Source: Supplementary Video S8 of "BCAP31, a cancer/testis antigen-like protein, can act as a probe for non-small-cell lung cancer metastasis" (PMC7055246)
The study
The authors lower or raise the level of BCAP31, a protein of the endoplasmic reticulum, in three human non-small-cell lung cancer cell lines, and compare the movement, size and shape of the cells with those of matched controls.

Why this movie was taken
It is one of 23 recordings, one for each cell line or transfection condition. By the order of the supplementary list, this one is ALN': A549 cells stably transfected with control lentivirus, the control for the BCAP31-overexpressing A549 line. Live, unlabelled cells were imaged by digital holographic microscopy (HoloMonitor M4, low-power 635 nm laser). There is no fluorescent marker: grey level and relief show optical thickness, with brighter meaning thicker (vertical bar, 0 to 13 µm). Single panel, tilted 3D view; horizontal scale bar 200 µm. The methods state one image every 15 min with tracking for 96 h; no clock is printed, so the exact span of this file is unsure.

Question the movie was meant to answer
How do these control cells move, and how do their number, shape, area and thickness behave over time?

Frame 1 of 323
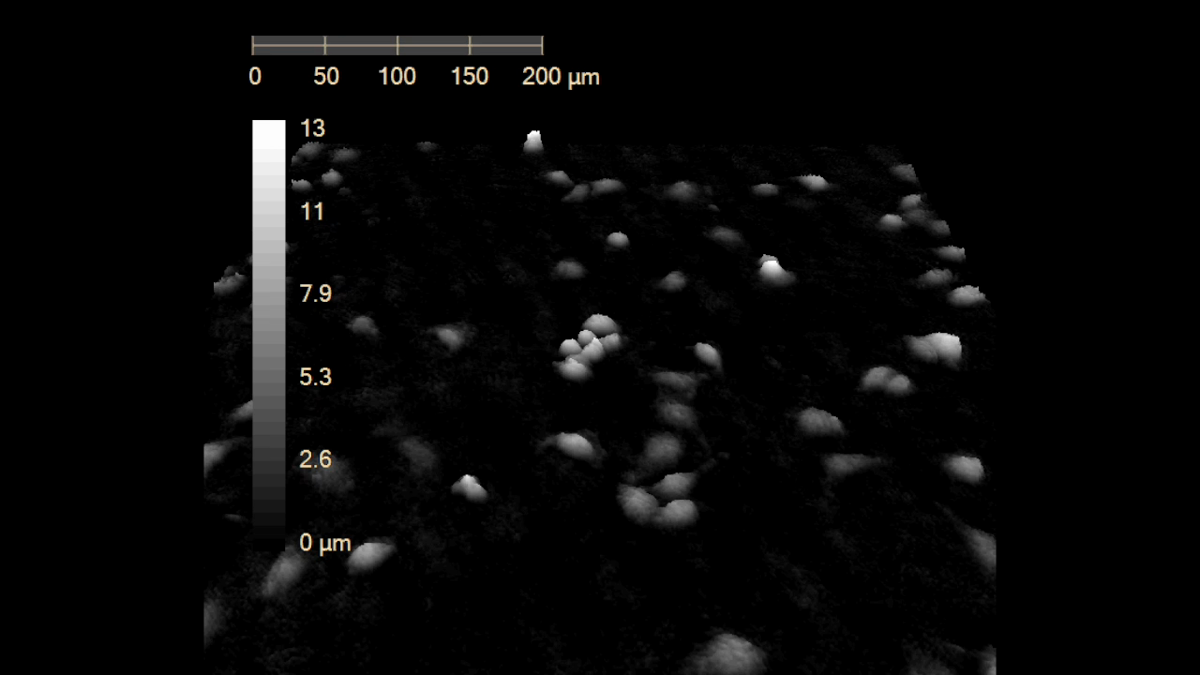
These are A549 cells, a human lung adenocarcinoma line of alveolar epithelial origin, carrying only a control lentivirus, so their BCAP31 should be at its normal level. BCAP31 is an ER membrane protein known from other work to help sort newly made membrane proteins and to take part in ER-linked apoptosis. The film sets the baseline of movement, growth and shape against which the overexpressing line is judged. A549 cells normally crawl by pushing out actin-driven lamellipodia, gripping the substrate through integrins and contracting the rear with myosin. They flatten as adhesion spreads them, and round up and thicken when they divide or detach.

The culture is now sparse, with wide bare substrate around single cells and small groups, so cells have room to migrate and proliferate. Most are attached but only moderately spread, their thick centres probably marking the nuclear region. One cell has a thick body with thin margins drawn out on either side, suggesting protrusions. Near it, about six compact domes press together, perhaps recent progeny or cells that have aggregated, while a neighbouring chain lies flatter and better spread. The few tallest, brightest cells could be mitotic, weakly attached or dying; a single frame cannot separate these, nor show movement.

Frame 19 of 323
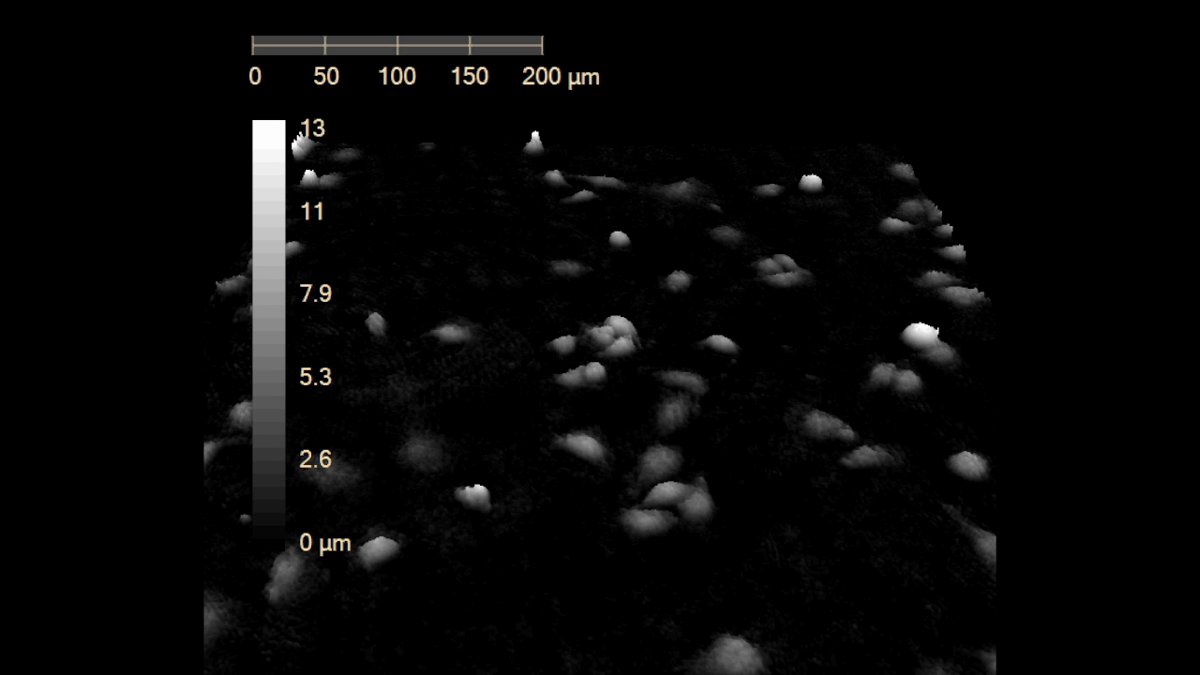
The A549 cells are remodelling their adhesions and contacts, and at least one has probably divided. The tall cell with a flatter shoulder stays thick at first, then is replaced by two or three much lower, touching domes. This fits mitotic rounding, cytokinesis and daughters re-spreading beside a neighbour, although a thick cell settling among its neighbours could look similar. Other cells go the opposite way: one at the edge of a pair thickens early and stays tall, and later a flatter cell becomes a compact, bright dome. Both have probably loosened their adhesions and raised cortical tension, perhaps before mitosis, but neither has divided.

The central cluster loosens and gains a visible member: its lowest, broadest dome gives way to two equal, touching domes that pull away from the other five. That cell was probably finishing division, unless a second cell was hidden behind it. In the neighbouring chain, one cell draws out a thin process and then retracts it as its trio packs closer, consistent with protrusion followed by actomyosin contraction. Most cells shift only about a cell length or less, so migration so far looks local.

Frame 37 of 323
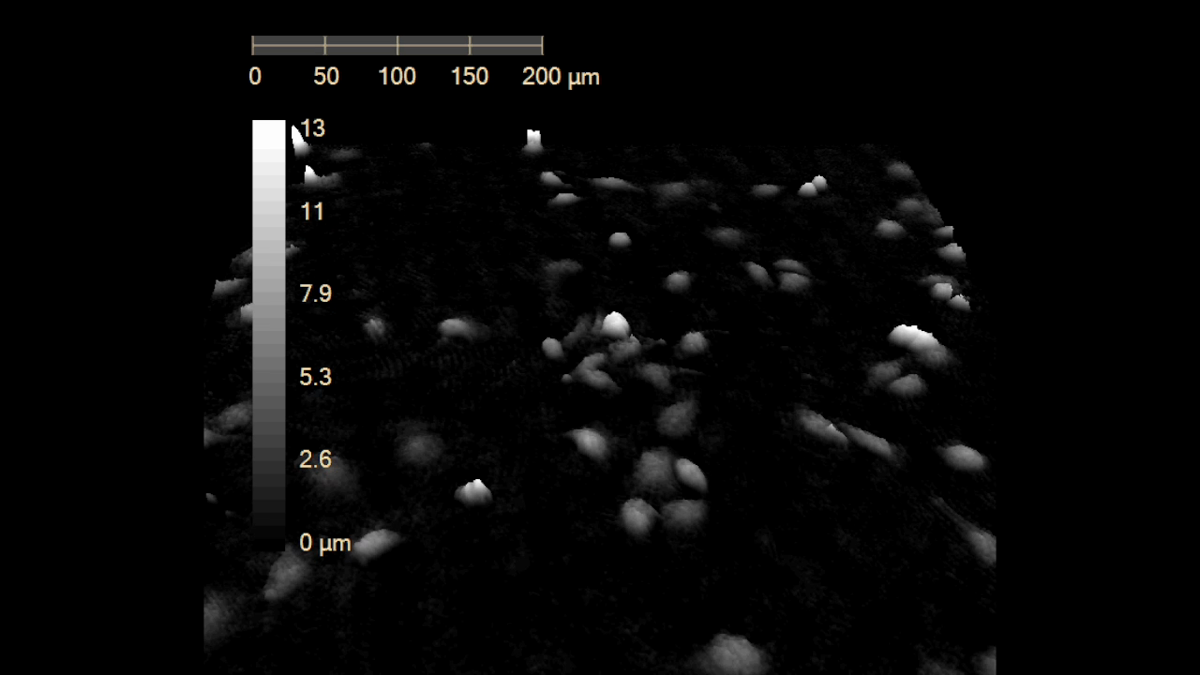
The A549 cells are still dividing. The clearest case is a low, spread cell at the edge of the field: it rounds up into a tall dome, then two smaller, lower domes take its place, as expected when cortical tension lifts a cell for mitosis and its daughters begin to re-spread. A compact, bright cell elsewhere also becomes two touching domes, probably by division. The tall cell beside a flatter neighbour lengthens and briefly shows a cleft, but remains thick and loses the clear notch, so its division is unproven. The movie seems to hold each image for several frames, so cleavage itself could be missed.

Contacts keep loosening. The central cluster opens into flatter cells with thin processes, while one member rounds up. One cell leaves a trio, and two separate cells elongate and meet end to end, consistent with local protrusion and crawling. The lower group still has four cells, now more distinct, so it has rearranged rather than grown.

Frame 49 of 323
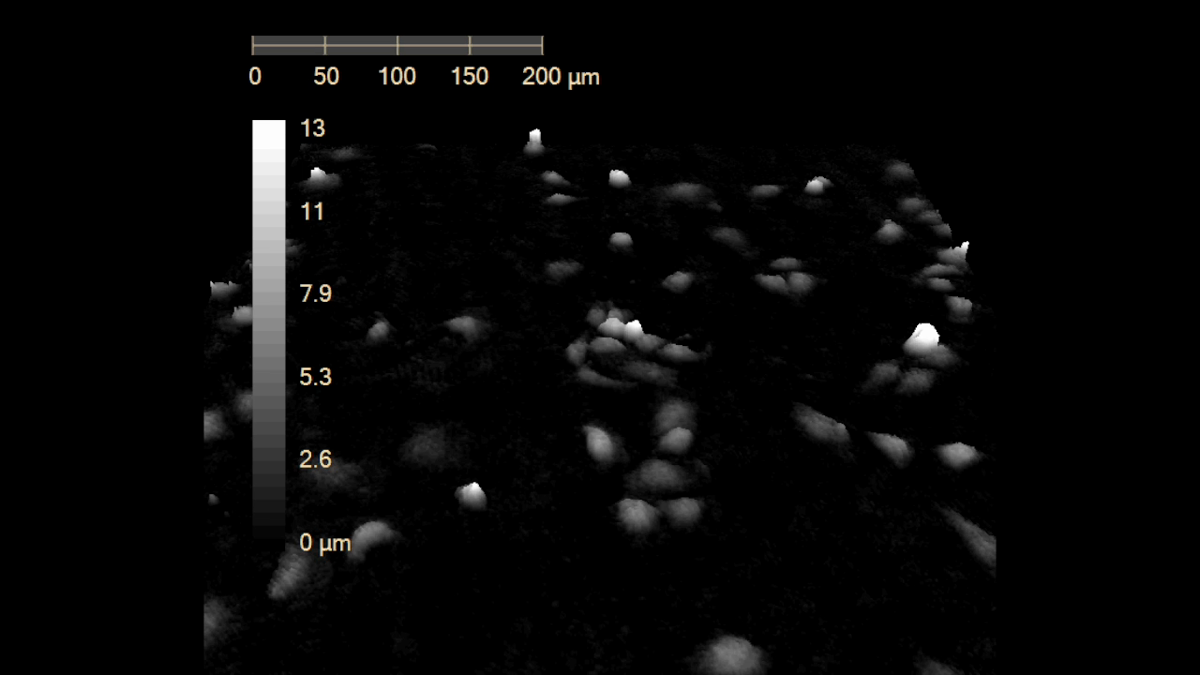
The A549 cells keep dividing while trading neighbours. In the central cluster, the tall rounded member gives way to two bright domes side by side, which fits cytokinesis. Both remain thick, so they have not re-spread, and a neighbour rising beside the original cell is not excluded. The cluster then draws together again, probably through renewed cell-cell contact and actomyosin contraction.

Contacts elsewhere are equally short-lived. The end-to-end pair parts and one partner shortens, as if its trailing adhesions had released. The thick oval cell leaves the lower foursome and abuts the cell above, while its former neighbour flattens and widens. A detached cell turns and rejoins its trio.

A low, elongated cell near the far edge rounds up late, perhaps entering mitosis. The tall cell that briefly showed a cleft contracts into one peak, arguing against completed division then. The two touching domes at the far edge remain two cells: the rear one lowers first and is partly hidden behind its taller sister, as expected if one daughter begins re-spreading sooner.

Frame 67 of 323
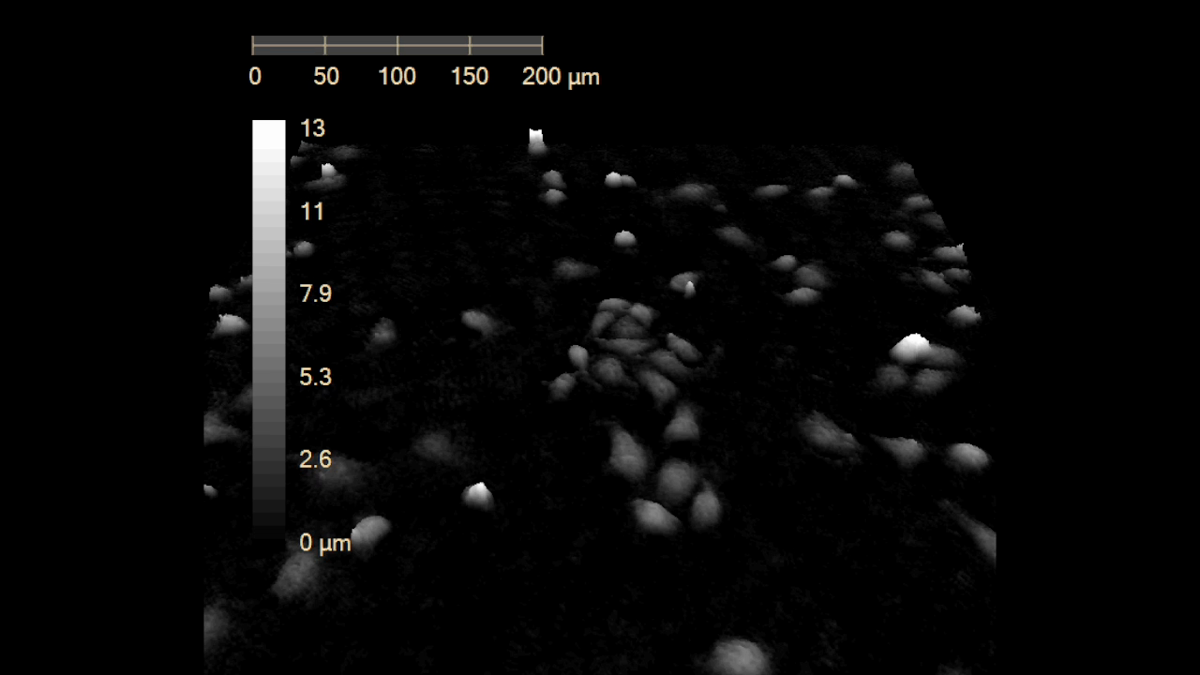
The A549 cells complete another division, and earlier progeny re-spread. Near the far edge, one compact bright cell splits into two matching peaks that stay adjacent and then lower. The two touching domes born earlier at that edge draw apart along the substrate and flatten, one sooner than the other, which settles that their rounding was mitotic. In the central cluster, the two tall domes flatten among their neighbours, strengthening the case for cytokinesis and renewed adhesion. The cluster now resolves into more, low-profile cells, through division plus recruitment.

One recruit is the upper cell of the pair below: the pair stretches toward the cluster, then the upper cell detaches and joins it, as expected of front protrusion with release of the old contact. The cluster's edge also extends a curved process that largely disappears by the end. Below, the oval cell elongates toward the lower group.

The tallest cell broadens but still does not divide, suggesting delayed mitosis or poor attachment. A small round body appears near the cluster, and later a similar one sits against a neighbouring cell, probably debris or an apoptotic fragment.

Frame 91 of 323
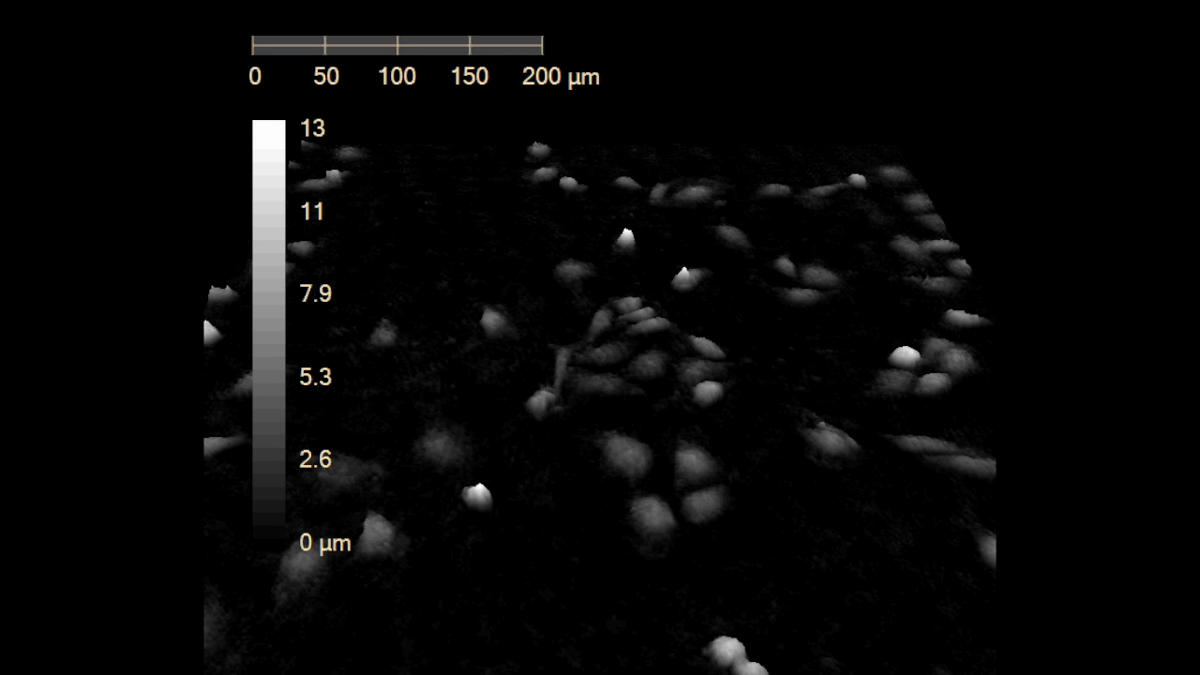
The A549 cells keep cycling while the central cluster spreads. The clearest division is in the lone cell nearest the viewer: it stays low and broad for most of the interval, then rounds into a compact, bright dome and ends as two touching domes, fitting mitotic rounding followed by cytokinesis. The tallest cell probably divides too. It briefly shows side-by-side peaks, then leaves one smaller, rounded cell in a group that now looks more populated. This favours late mitosis over poor attachment, with one daughter perhaps re-spreading sooner.

The cluster loosens into flatter cells, and a stretched cell or process at its edge reaches the cell beside it. Below, one cell draws into a teardrop with a trailing tail, joins the cluster and becomes compact; it has either retracted its rear or begun mitotic rounding. The lower foursome keeps its number but separates more clearly, whereas the isolated bright cell neither spreads nor divides, so it may be arrested or dying.

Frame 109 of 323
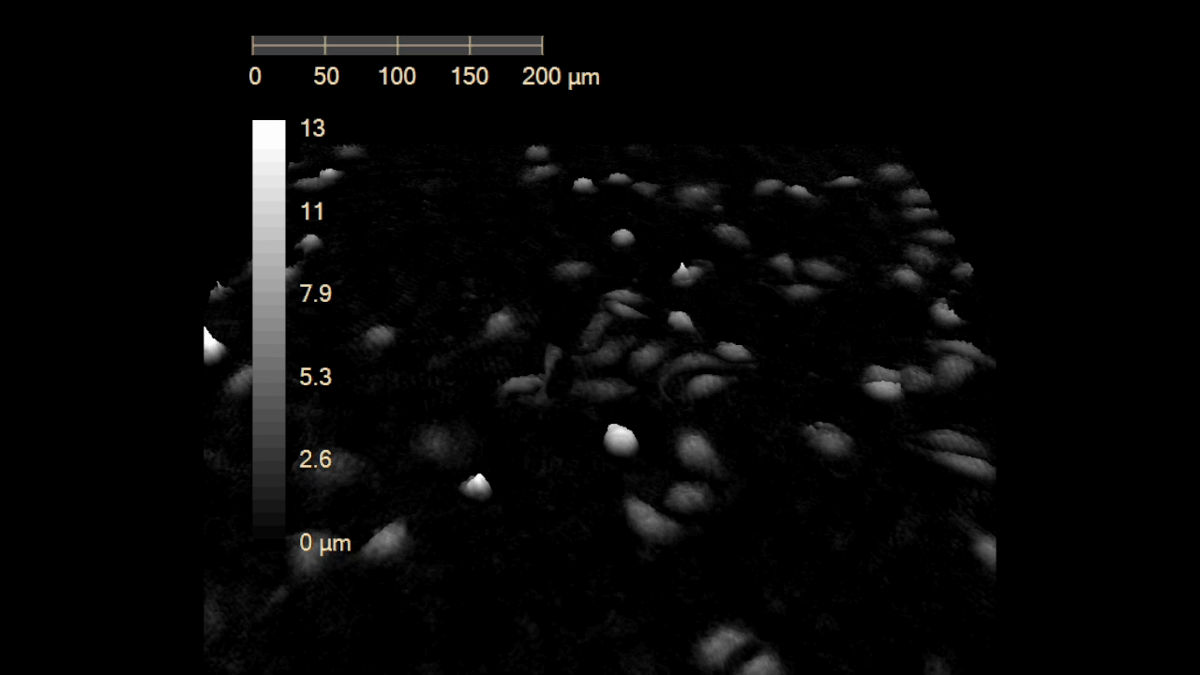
The A549 cells are moving through both halves of the rounding cycle. In the lower foursome, one cell stays broad until late, then abruptly contracts into the brightest dome of the group. This fits mitotic entry, when adhesions are released and cortical tension rises, although detachment could look the same until it divides. Conversely, the two touching domes nearest the viewer lower, widen and open a clear gap between them, supporting the earlier reading of cytokinesis followed by daughters rebuilding adhesions.

The rounded cell in the group at the side loses height early. That group ends with a notched, two-lobed dome, perhaps recent daughters or two overlapping neighbours.

In the central cluster, the compact marginal cell flattens and draws out a point, and thin, curved cells or lamellae wrap beside it. A smaller cell at the cluster's edge thickens late. The former teardrop also re-spreads without clear division, favouring rear retraction over mitosis. The isolated bright cell still neither spreads nor divides.

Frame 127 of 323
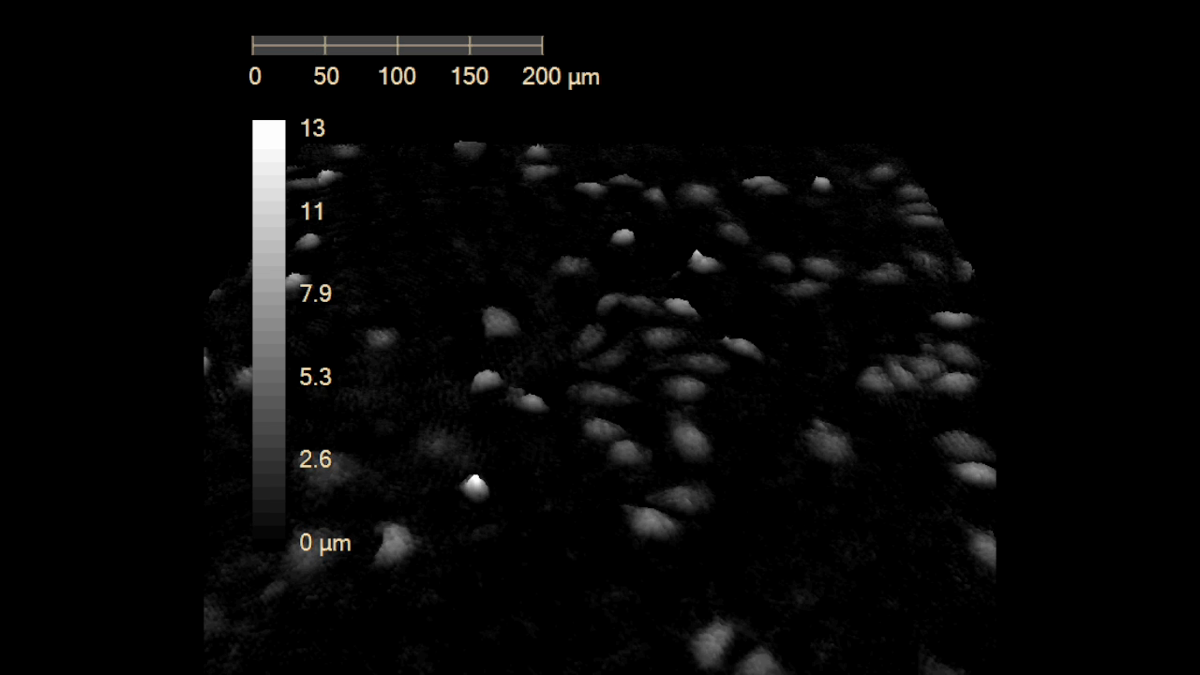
The A549 cells complete a division that the last interval only suggested. The tall dome in the lower foursome resolves into two bright, touching cells, which then lower and broaden while staying adjacent. That order fits mitotic rounding and cytokinesis, followed by daughters relaxing cortical tension and rebuilding adhesions, and it argues against simple detachment. The notched dome in the group at the side also opens into distinct, lower cells packed against their neighbours, so recent daughters become more likely there, though overlap is not excluded.

At the central cluster's margin, two thin, linked cells come apart. One shortens into a dome first; the other draws into a club on a narrow stalk, then becomes compact with only a small remnant beside it, probably by actomyosin contraction pulling in a stretched process. The curved band wrapped around a neighbour straightens into a separate low, elongated form, so it was probably a whole cell rather than a lamella. The isolated bright cell still neither spreads nor divides.

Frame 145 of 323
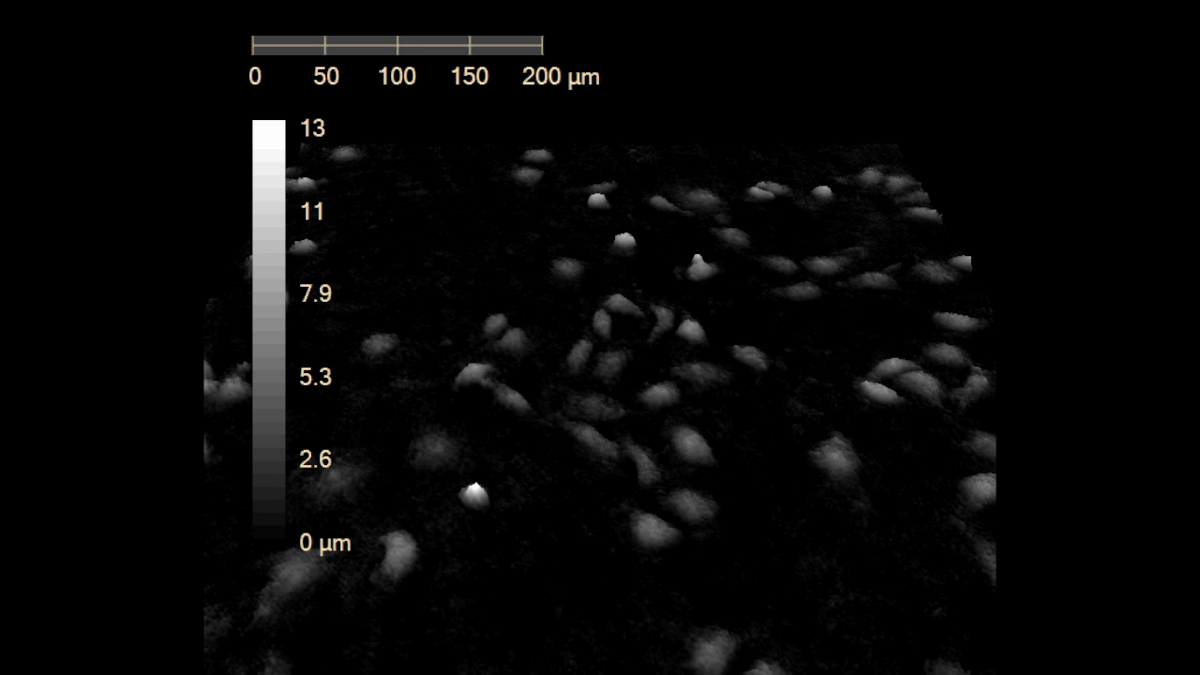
The A549 cells give another complete division. The broad, low cell standing off the central cluster rounds into a tall, bright dome, more than doubling in apparent height from about 5 to about 12 µm in one image step. It becomes two touching domes in the next recorded image, and these lower while staying side by side. This is the order expected when mitotic cortical tension lifts the cell, cytokinesis splits it, and the daughters begin rebuilding adhesions. A low cell near the far edge has turned compact and bright only at the end, perhaps entering mitosis.

Rounding does not always lead to division. One of the two sisters just born in the lower group, now at the cluster's lower margin, becomes domed and then stretches into a slender cell without splitting, so it was contracting between crawling steps rather than re-entering mitosis. Its sister also elongates, and two compact cells beside the cluster extend toward them, forming a nearly end-to-end chain, probably by protrusion and new contact. The cluster's upper arch breaks into separate, curved cells around a bare gap, and the side group also loosens. The isolated bright cell remains unchanged.

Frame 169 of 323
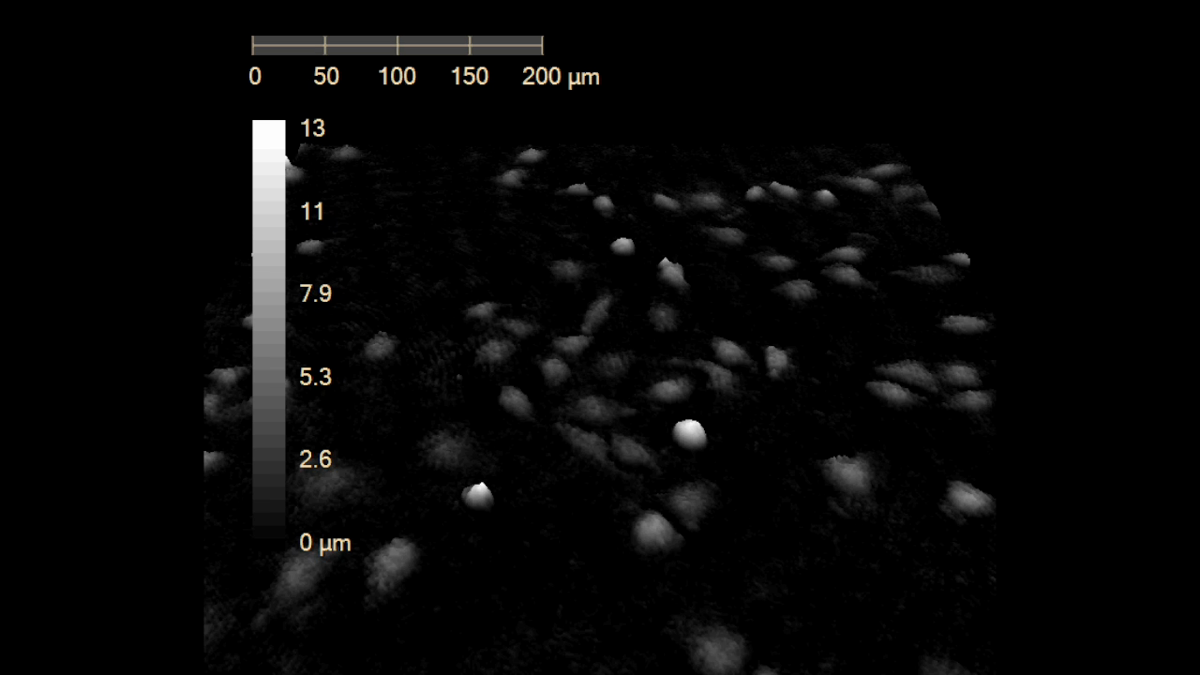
The A549 cells alternate between crawling and rounding, and one has probably just entered mitosis. A broad cell at the central cluster's lower margin narrows into a teardrop, then abruptly becomes a smooth, tall dome, among the thickest in the field. Adhesion release and rising cortical tension would do this, but only cleavage or re-spreading can separate mitosis from simple contraction.

Beside the cluster's bare gap, a compact cell stretches into a spindle, then shortens farther outward, a crawling step in which the front probably advances before the rear lets go. The gap's arch and the end-to-end chain also break into separate cells.

In the side group, a curved cell lengthens over its neighbour. A bright dome then appears at its far end and soon flattens, either that cell retracting or a neighbour briefly rounding, with no clear division.

The compact cell near the far edge lowers beside its existing neighbour without an obvious extra cell, weakening the mitotic reading. The isolated bright cell still stays tall and undivided.

